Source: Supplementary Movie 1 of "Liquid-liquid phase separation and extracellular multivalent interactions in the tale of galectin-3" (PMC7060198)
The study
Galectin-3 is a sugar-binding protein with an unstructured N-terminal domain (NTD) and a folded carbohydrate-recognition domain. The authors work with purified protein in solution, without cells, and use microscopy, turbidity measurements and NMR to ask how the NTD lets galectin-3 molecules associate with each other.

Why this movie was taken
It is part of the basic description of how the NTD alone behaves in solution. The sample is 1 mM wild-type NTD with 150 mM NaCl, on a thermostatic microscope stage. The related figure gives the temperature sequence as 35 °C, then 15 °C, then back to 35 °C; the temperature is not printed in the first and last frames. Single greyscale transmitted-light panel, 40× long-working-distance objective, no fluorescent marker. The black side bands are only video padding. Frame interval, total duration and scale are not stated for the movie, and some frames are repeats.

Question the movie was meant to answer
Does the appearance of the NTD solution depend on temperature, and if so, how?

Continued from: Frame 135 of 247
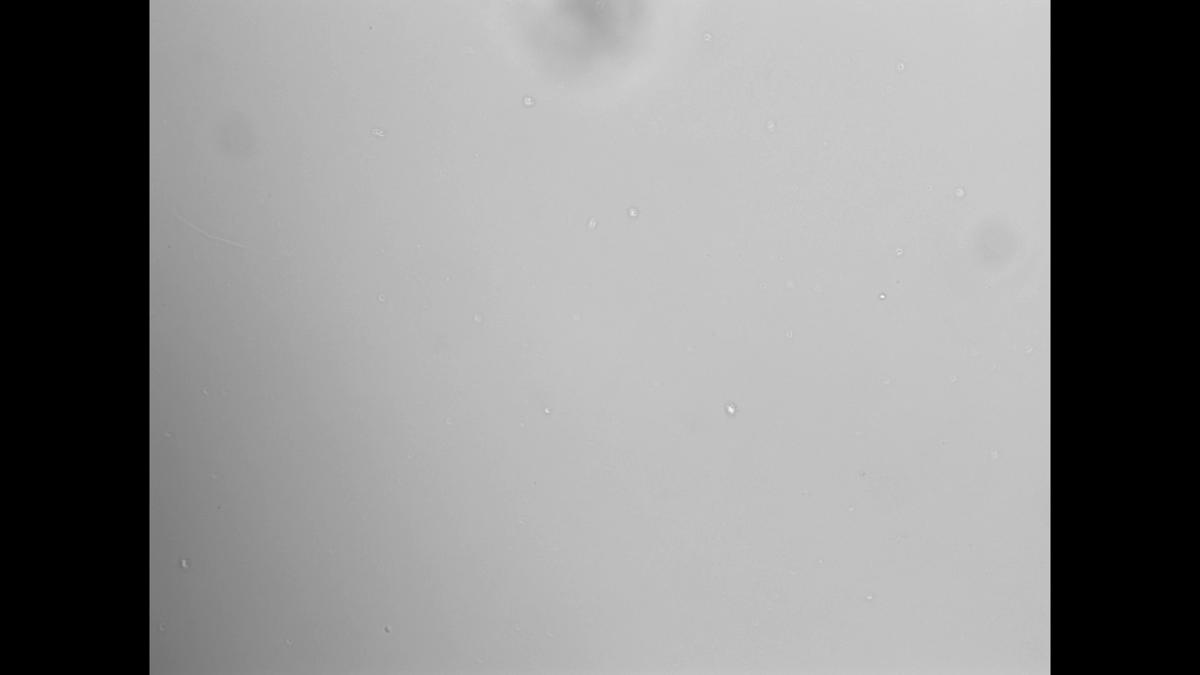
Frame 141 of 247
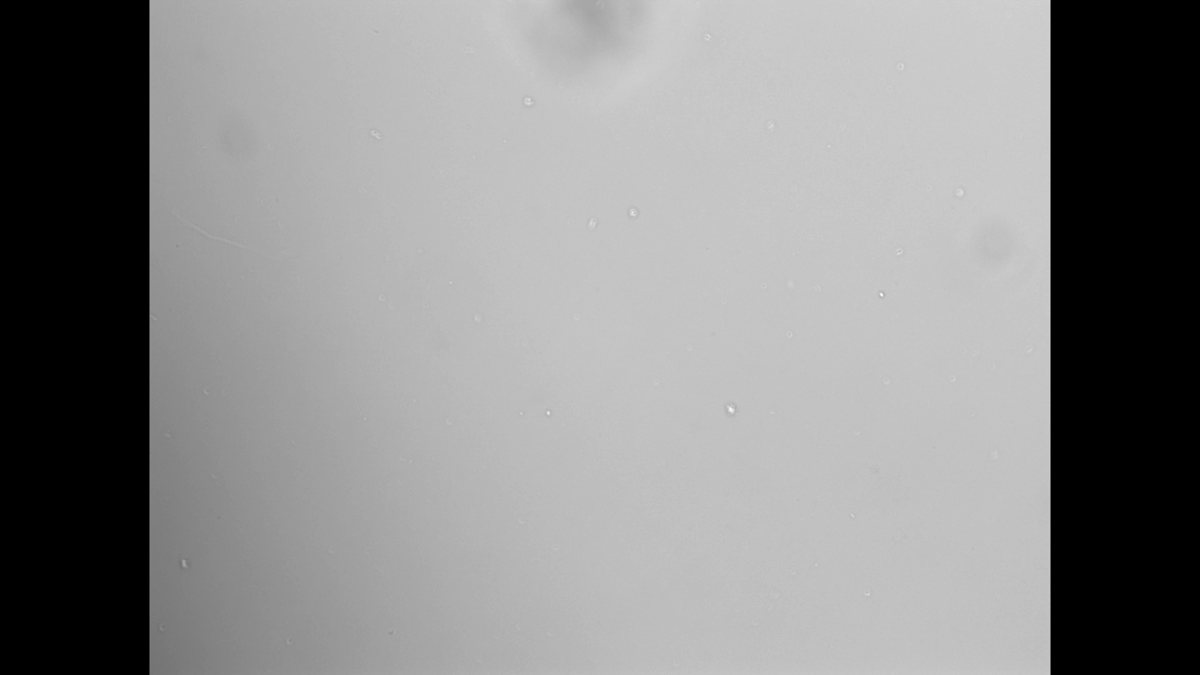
The NTD stays dissolved, with no droplets re-forming, so the solution still looks like a single phase below saturation. Any rewarming has not yet brought the NTD back to the point where the chains separate. Small clusters of chains could still form and break up, but they would be too small to see here.

The faint traces left where droplets had been and the larger irregular specks keep their place and contrast. This fits material stuck to the chamber better than dense liquid that is still dissolving.

Several tiny particles shift by short distances in different directions, and an elongated one turns slightly, while the stuck specks stay put. Their lack of a shared direction suggests thermal jostling more than bulk flow, and supports a fluid medium rather than a gel. These particles are probably debris or insoluble protein, because none grows or rounds up as a new droplet would.

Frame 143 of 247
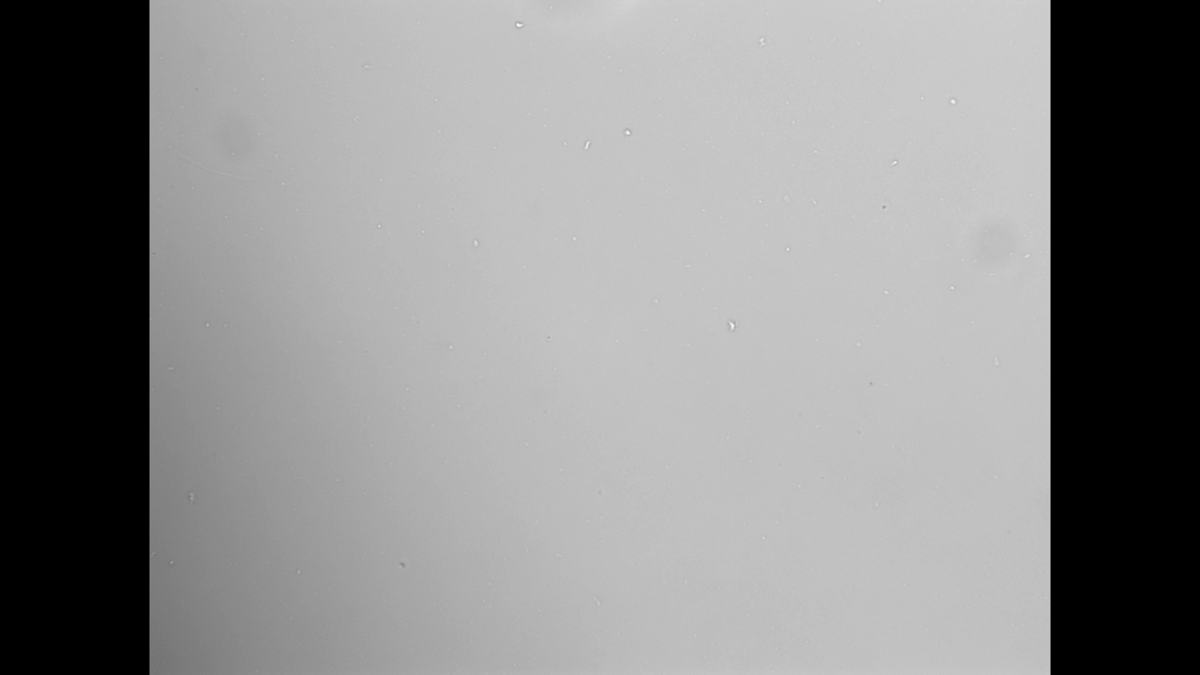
The NTD solution still shows no clear return to two phases. The specks and the thread-like fibre all shift together, by about an eighth of the field height with a rotation of about 2°, between one exposure and the next, and keep their mutual spacing. The chamber has therefore moved or been repositioned; flow or diffusion would not carry everything so rigidly. From here each exposure also lasts about half as many frames on screen, so this is probably the start of a second recording, with an unknown wait in the cold before it. The joint shift supports most of the remaining material being stuck to one surface rather than floating in the dissolved protein.

Many tiny bright points now dot the medium. They could be the first droplets nucleating as rewarming strengthens the contacts between chains. However, existing faint rings sharpen into compact points at the same time, so a focus correction probably reveals at least some particles that were already there. If the points are new dense phase, they should grow, round up and multiply.

Once the shift is allowed for, about a fifth of the stronger points lie where the original droplets stood, two to three times as many as chance would give. Some are therefore probably protein left on the surface by dissolved droplets, or surface features that had held them.

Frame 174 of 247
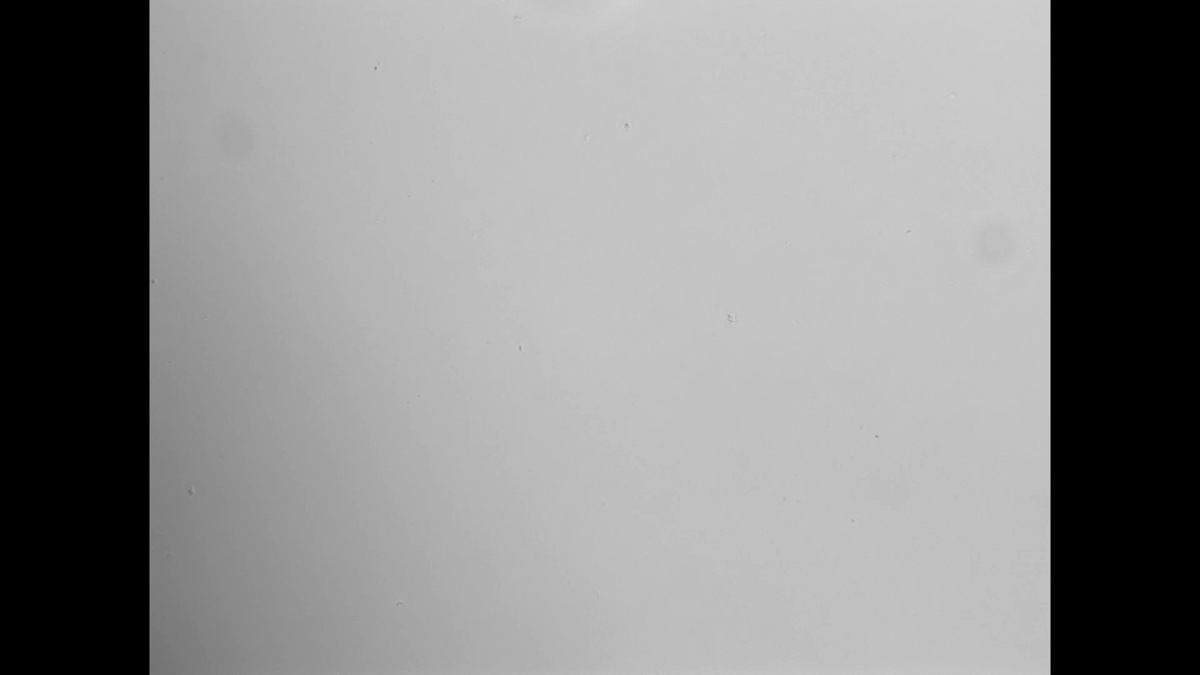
The NTD remains dissolved, with no round droplets re-forming, so the solution probably still lies outside its two-phase region. If rewarming has begun, it has not yet strengthened the contacts between chains enough to rebuild a visible dense phase.

The tiny bright points neither grew, rounded up nor multiplied; they gradually faded. That weakens my earlier suggestion that they might be new droplets. Their fading is not good evidence of further dissolution either, because the fixed irregular specks fade with them and change from mainly bright to darker contrast, as expected from a focus shift, possibly thermal.

Meanwhile, several small dark particles travel gradually relative to the fixed specks. Most move in roughly the same direction, but by different amounts and with different sideways shifts. Slow flow or settling plus thermal jostling could explain this, and it again supports a fluid medium. They do not swell as they move, so they are probably debris or insoluble protein.

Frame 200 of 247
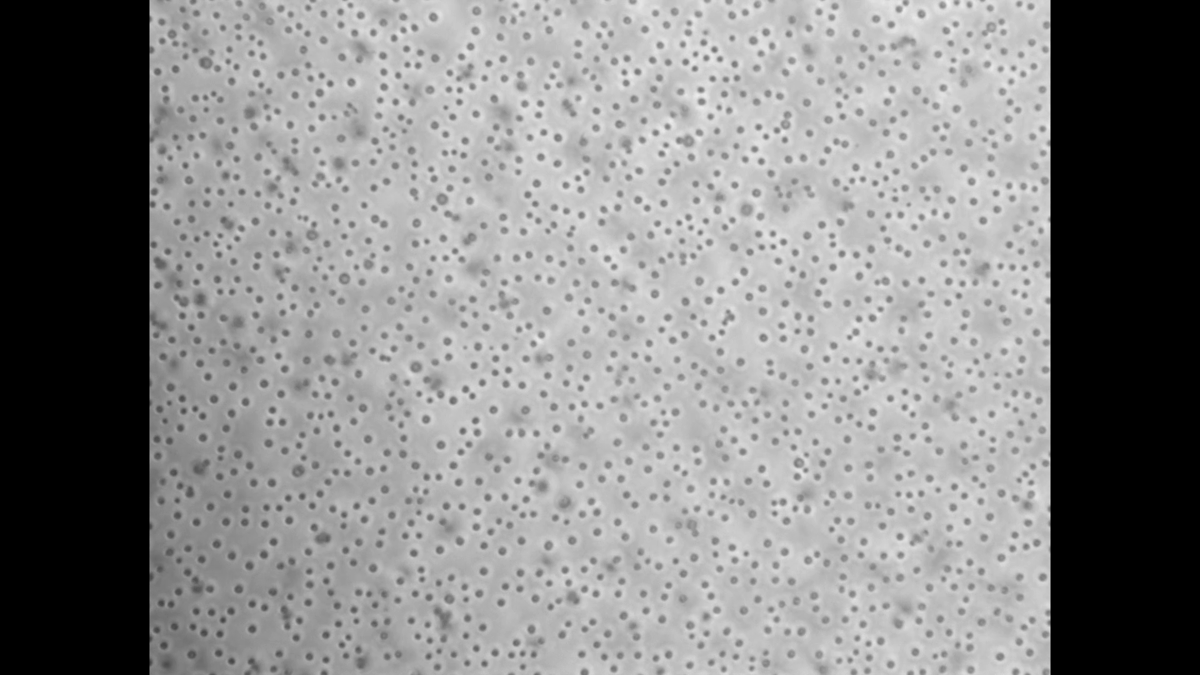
The NTD has separated into two phases again, which supplies the missing half of the temperature test. Within a few frames of the first faint points, tiny droplets appear across the whole field, then grow round in place, quickly at first and more slowly later. This fits a solution pushed past saturation: many droplets nucleate at once, and growth slows as the dilute phase is drained. If this is the return to 35 °C, warmth strengthens net attraction between chains, and dissolution and re-formation together argue against irreversible aggregates or bubbles.

Most droplets return to their old places. Once the chamber shift is allowed for, about 90% of the original droplets have a new one at the same site, against about 5% by chance. Droplets therefore start mainly at fixed spots on the chamber surface, perhaps traces of NTD left behind or defects in the glass, and not at random in the liquid. The place is remembered but the size is not: sites of large and small original droplets regrow alike. The new droplets are more uniform and somewhat more numerous than the first population, probably because they are younger and have had little time to fuse or coarsen. The blurred dark patches that accumulate later are probably droplets at other depths. No clear fusion is visible, so fluidity remains untested.

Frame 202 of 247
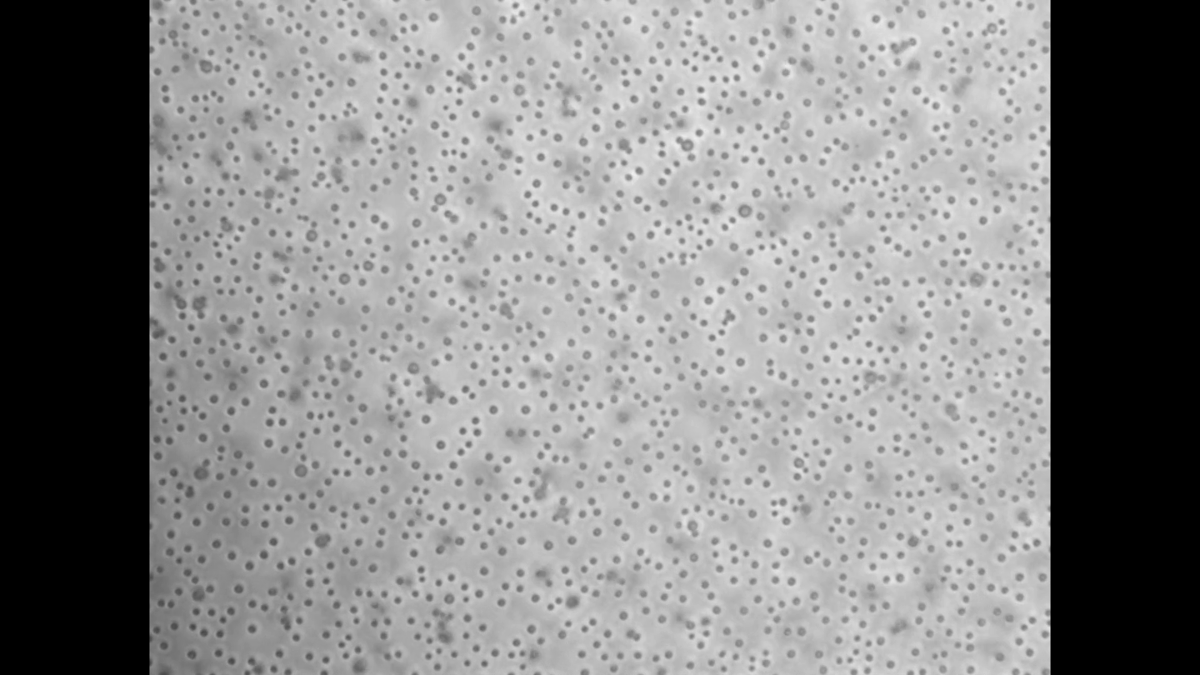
Part of the NTD's dense phase is still suspended and is now probably settling toward the layer of droplets on the chamber surface. Several blurred patches sharpen into rounded outlines or small groups, some with a slight sideways shift, while other patches move or appear. The surface droplets stay in place and equally sharp, so a focus change cannot explain this. Protein-rich droplets should be heavier than the dilute phase and sink, although these frames show only approach to the focal plane, not which way is down.

This supports my reading of the patches as droplets at other depths, and shows that arrival from the solution can add to growth on the surface. Some arrivals are wider than their surface neighbours, perhaps because larger droplets form by collisions on the way or fall faster. The surface droplets barely change in size, so growth by taking up dissolved chains is slow over this short interval. No fusion is clear, even where arrivals overlap settled droplets.

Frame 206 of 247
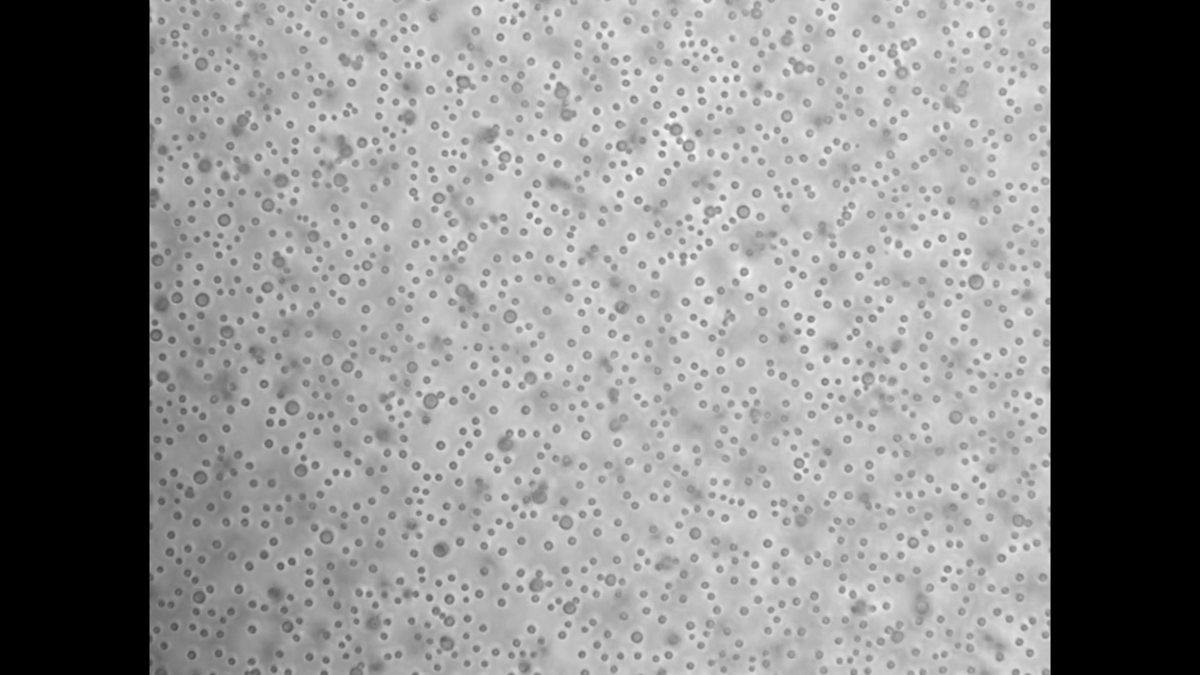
More of the suspended dense NTD phase has joined the layer of droplets on the chamber surface, so the droplet population there is becoming mixed in size. Several blurred patches are replaced at or near their sites by crisp round droplets, often clearly wider than their neighbours, while other patches remain or newly appear. The small settled droplets largely keep their places, so the larger ones probably came from solution, and not from coarsening within the layer. The paler centres and sharper rims follow a brief loss of focus and a refocus, so they do not show a change in protein density or reliable growth.

A few arrivals that looked like overlapping pairs are later single and round, as expected if liquid droplets fuse and relax. This is the first hint of fluidity, but no merging neck is resolved, and sinking into focus could look similar. Small droplets touching on the surface still stay separate, perhaps because contact with the chamber holds them in place.

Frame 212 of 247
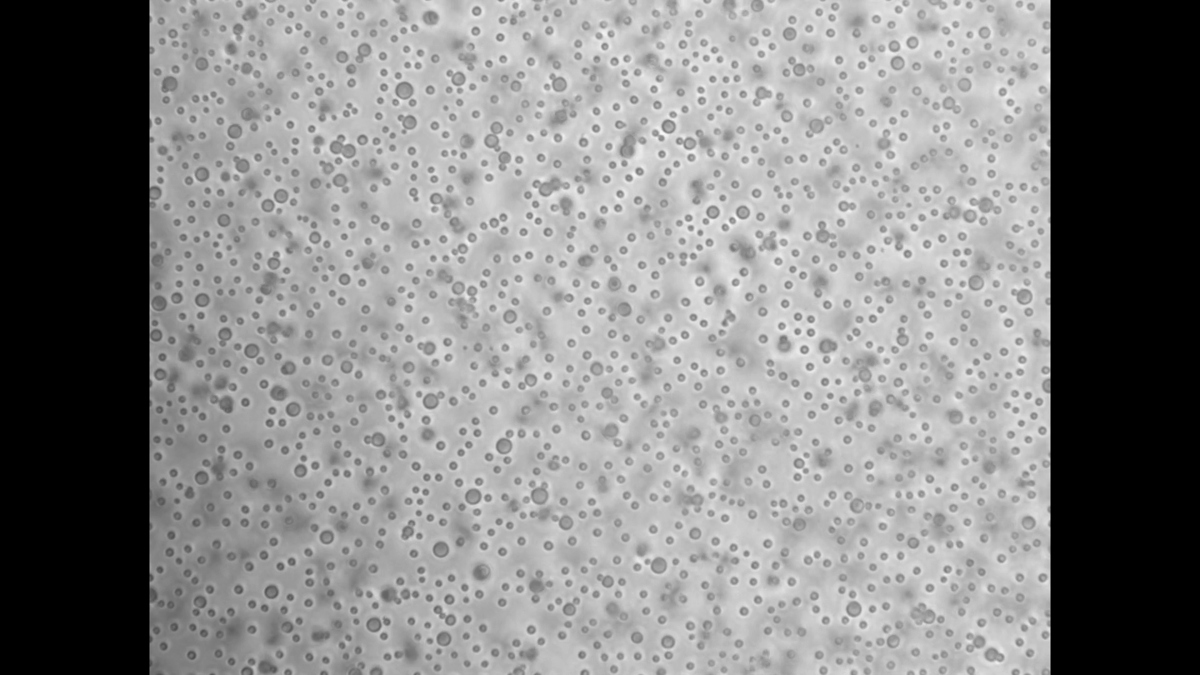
The suspended dense NTD phase keeps reaching the chamber surface, so the layer there now holds many more large droplets. Several blurred patches turn into crisp round droplets at or close to the same sites, and one resolves into two touching droplets. New patches replace them, so the supply from solution is not exhausted. The arrivals are often the widest droplets in the layer, which fits growth by collision and fusion while suspended, where nothing pins them.

The small settled droplets mostly keep their size and place, even beside much larger neighbours. Protein is therefore not visibly passing from small to large, and the dilute phase is probably near balance with the droplets.

The hint of fluidity gets a little stronger: a touching pair in the layer, and a small cluster elsewhere, are each replaced by one rounder, wider droplet near the same spot. This suggests liquid fusion, but no joining neck is caught, and sideways movement or new arrivals could look similar.

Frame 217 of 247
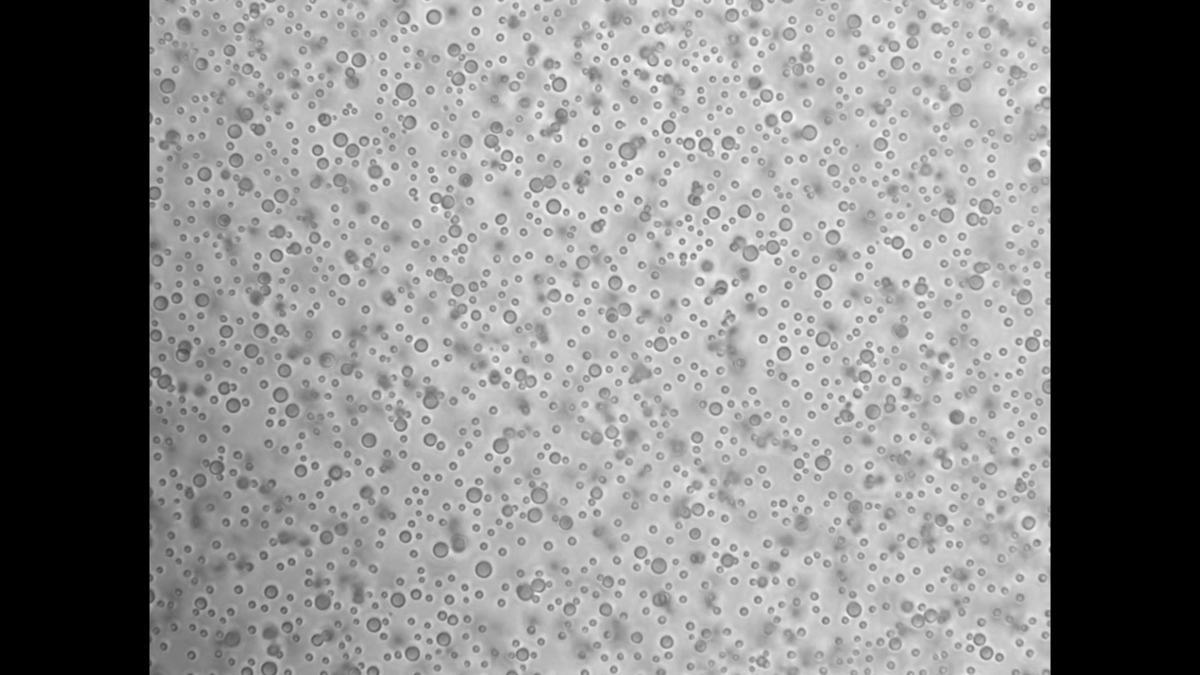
The suspended NTD dense phase keeps reaching the chamber surface, and some of it now fuses there as a liquid. Many more blurred patches have resolved into crisp, wide droplets, and new patches replace them, so the supply from solution continues.

Several arrivals first look lumpy, a large body with a smaller bulge, and then become single round outlines at the same site within a frame or two. The clearest case is a small settled droplet touched by a larger arrival: both are in focus in one exposure, and in the next a single round droplet stands between their old centres. Its radius is within 1% of the value expected if the two volumes had been added. A large droplet merely hiding or pushing aside the small one would not grow in this way. Surface tension rounds the merged drop within one exposure, although no neck is caught.

Most small settled droplets keep their size and place, and many touching pairs stay separate. Growth in the layer therefore comes mainly from arrivals and local fusion, with no visible transfer of dissolved protein from small droplets to large ones.

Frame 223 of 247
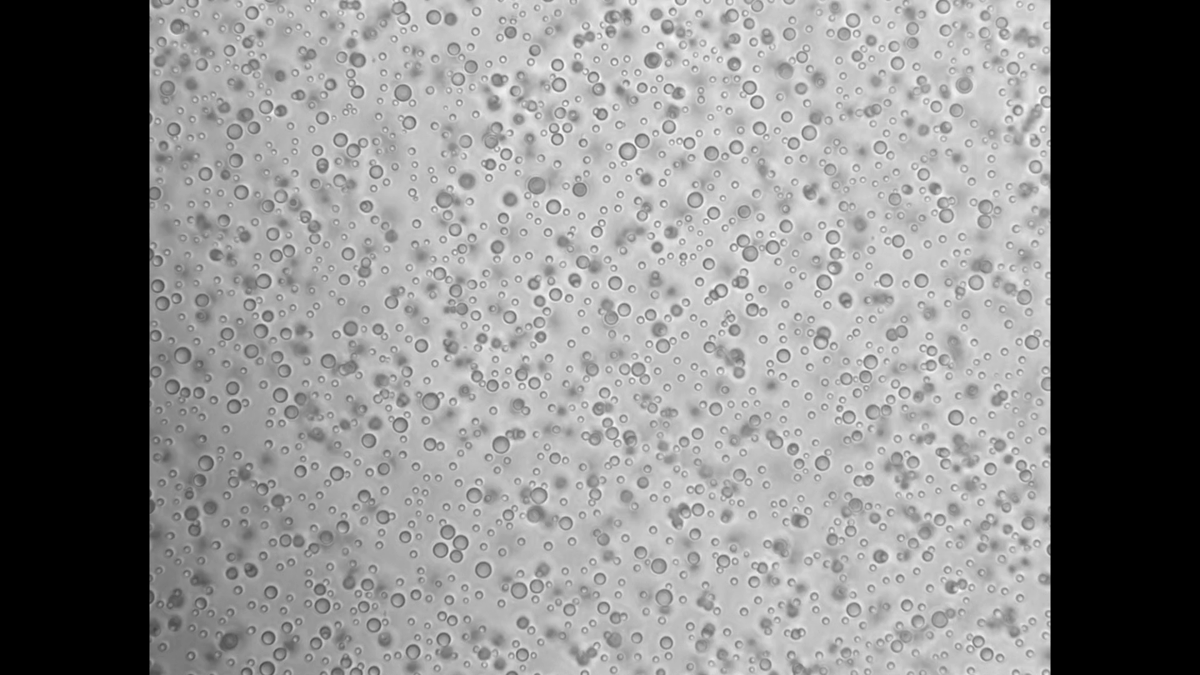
The suspended NTD dense phase keeps settling, so large droplets make up a growing share of the layer on the chamber surface. Blurred patches give way to wide, round droplets at or near their sites, several landing beside one settled earlier to form a tight group, while other patches remain or appear. Supply from solution is therefore still not exhausted.

The small settled droplets suddenly look paler and narrower at the end of the interval, but this is not protein loss: they change together in one step, keep their places, and many suspended droplets sharpen at the same time, as expected if focus moved slightly into the solution. That step also makes some arrivals look more abrupt than they were.

One unequal touching pair is replaced by a single, wider round droplet at the same site, which again suggests liquid fusion without showing a neck. Other touching pairs stay separate, so contact alone does not bring quick merging, perhaps because the surface holds them or they lie at different depths.

